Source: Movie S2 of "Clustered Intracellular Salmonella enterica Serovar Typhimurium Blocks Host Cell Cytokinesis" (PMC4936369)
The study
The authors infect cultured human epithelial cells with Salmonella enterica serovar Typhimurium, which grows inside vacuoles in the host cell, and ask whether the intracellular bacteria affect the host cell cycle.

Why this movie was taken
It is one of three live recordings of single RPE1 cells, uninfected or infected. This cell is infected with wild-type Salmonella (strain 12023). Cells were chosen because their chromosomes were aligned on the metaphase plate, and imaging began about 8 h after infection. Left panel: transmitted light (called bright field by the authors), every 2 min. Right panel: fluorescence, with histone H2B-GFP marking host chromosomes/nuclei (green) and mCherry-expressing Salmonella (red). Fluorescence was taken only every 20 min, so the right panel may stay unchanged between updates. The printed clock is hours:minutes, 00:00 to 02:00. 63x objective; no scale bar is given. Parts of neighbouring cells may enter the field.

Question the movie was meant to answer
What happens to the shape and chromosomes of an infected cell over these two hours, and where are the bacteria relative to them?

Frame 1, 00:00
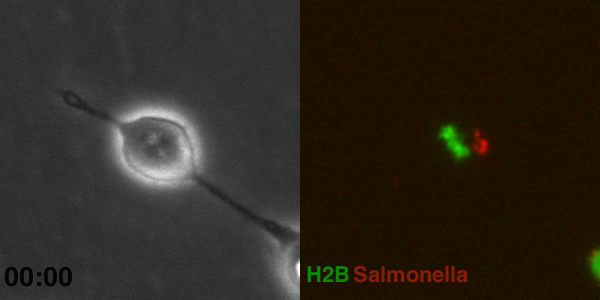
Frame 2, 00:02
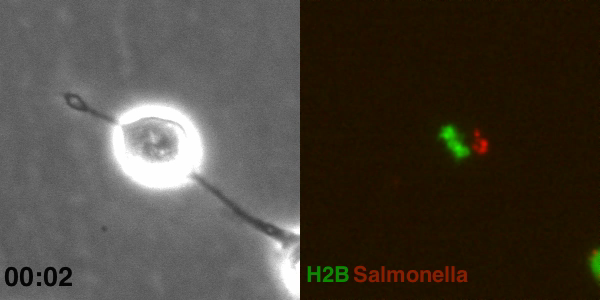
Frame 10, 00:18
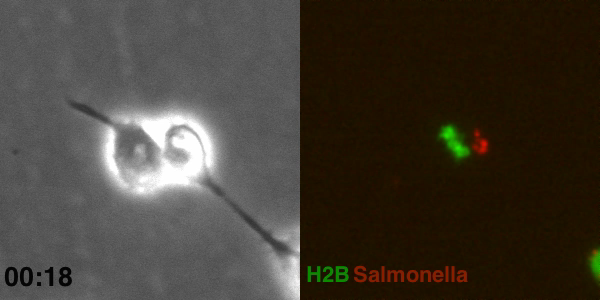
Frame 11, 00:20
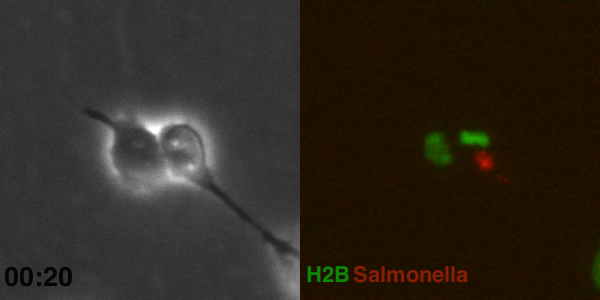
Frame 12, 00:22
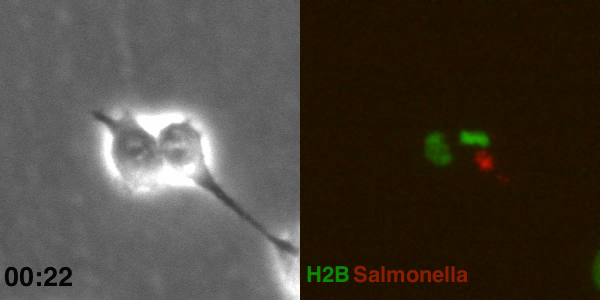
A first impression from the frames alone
A cluster lying off the cleavage plane goes whole to one daughter, and the cell divides. Seen: at 00:00 the mCherry cluster lies beside one face of the H2B-GFP plate. At every later update all detectable mCherry in the pair is in one daughter, and the pair divides and separates visibly. My notes record that a companion infected cell, with bacteria at the end of the plate and later between the chromosome sets, failed to divide. Inference: cluster position relative to the division plane may matter more than infection itself. A cluster in one half-cell could be harmless to the furrow, and tight clustering would make inheritance all-or-none and leave one daughter free of bacteria. Two cells cannot establish this.

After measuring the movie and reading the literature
Off-centre bacterial cluster passes to one daughter cell
In this one infected cell the Salmonella cluster sat to one side of where the cell would split, all detectable bacteria went into one daughter and the cell divided normally; the authors themselves publish this cell as their 'away from the cleavage plane' example.

The cause of the successful division cannot be tested here. There is one infected cell per outcome, and the cell that failed also carried a larger cluster. What follows is one observed case.

In this RPE1 cell the Salmonella cluster lies wholly to one side of the metaphase plate, its nearest edge 9 px from the plate axis, though also shifted along the plate. At 6 of 6 later fluorescence updates all counted red is on one daughter's side. No pixel in the sister's outline exceeds threshold at 5 of 5 updates; planted spots of amplitude 20 were always found, but those of 10 mostly missed. At 00:20 only the area round the sister nucleus was tested. So the sister has no detectable bacteria, which is weaker than being free of them. The furrow appears by 00:10, chromatin is shared within 3.5%, and the bridge is no longer continuous by about 01:52.

S3 is the contrast: its cluster straddles the plate plane, the furrow forms, and it relaxes into a binucleate cell. Against a simple reading, at 00:20 81% of that cluster was on one side, nearing half and half at 00:40. The S3 cluster also covered 2.0 times the area at the start. Uninfected S1 divides.

The best explanation is that a cluster confined to one half leaves the furrow clear, while one crossing the plane obstructs it. I put 65% on position as a main cause for this pair and 25% on load. The paper itself allows for microcolony size.

None of this is new. The paper states that division was normal when the microcolony lay outside the furrow, cites this movie, and prints this cell in Fig. 3H as 'away from the cleavage plane'. Its counts cover microcolonies, binucleation and furrow proteins, not cluster position; about 28% of wild-type-infected cells with microcolonies are not binucleated, for reasons not given (Fig. 3F).

The paper shows but does not name one-daughter inheritance. That is one cell in one plane. It follows from geometry and is known for aggresomes, which pass to one daughter while division is normal; fibres in RPE-1 bridges can also end in one daughter. The reader's idea that tight clustering makes inheritance all-or-none is untested and a little weakened, because separate satellites went to the same half. Progress needs many mitoses in 3D, with position and load scored separately.

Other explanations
1. Load or cluster size. Seen: at 00:00 S3 area is 365 against 184 px at half peak (2.0-fold), 1.6-fold at 00:20; red sum 62,218 against 27,787, though display scaling differs and S3 red approaches saturation later (peak 253-254). The paper says size could contribute, since mutant microcolonies binucleate less. Untested apart from position; about 25% as main cause.
2. Chance failure in S3 unrelated to the cluster. Under 3% of uninfected cells show abnormal furrow markers, which is not a direct failure rate; about 5%.
3. Other effects of infection on the cytoskeleton. The text argues against microtubule bundling; not testable in the movies; about 5%.
4. Separate issue, undetected bacteria in the sister: one wide-field plane and weak sensitivity below amplitude 15; about 15%. It would affect inheritance, not division.

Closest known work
Nearest: PMC4936369 (opened; the source): same cell, same position rule. What is left is only that it does not name one-daughter inheritance.
PMC1750924 (opened): aggresomes at the microtubule-organising centre go to one daughter, leave the other free, and division is normal, with 100 transfected HEK293 cells recorded. Same logic, protein aggregates instead of bacteria.
PMC4891019 (opened): chrysotile fibres in the RPE-1 bridge; about 20% regress, some finish and give the fibre to one daughter. Same block idea, inert fibre.
PMC2946958 (abstract only): Theileria is distributed to both daughters using host spindle; opposite inheritance.
PMC2657910 (abstract only): a Chlamydia inclusion protein blocks cytokinesis; same outcome as S3, different proposed cause.

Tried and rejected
Bacteria in the sister: none above threshold at 5 of 5 updates with a measured detection limit. A bacterium left in the gap at 02:00: the faint spot lies over an out-of-focus smudge, with similar spots elsewhere outside the cells, so not pursued. Unequal chromosome separation: daughters match within 3.5%; my first draft said 2%, which was wrong for 00:20. All-or-none through tight clustering: weakened, since separate satellites were also in the same half. The first geometry script stopped before S2 frame 61 and S3; redone. Searches for Salmonella inheritance by host daughters gave nothing direct.

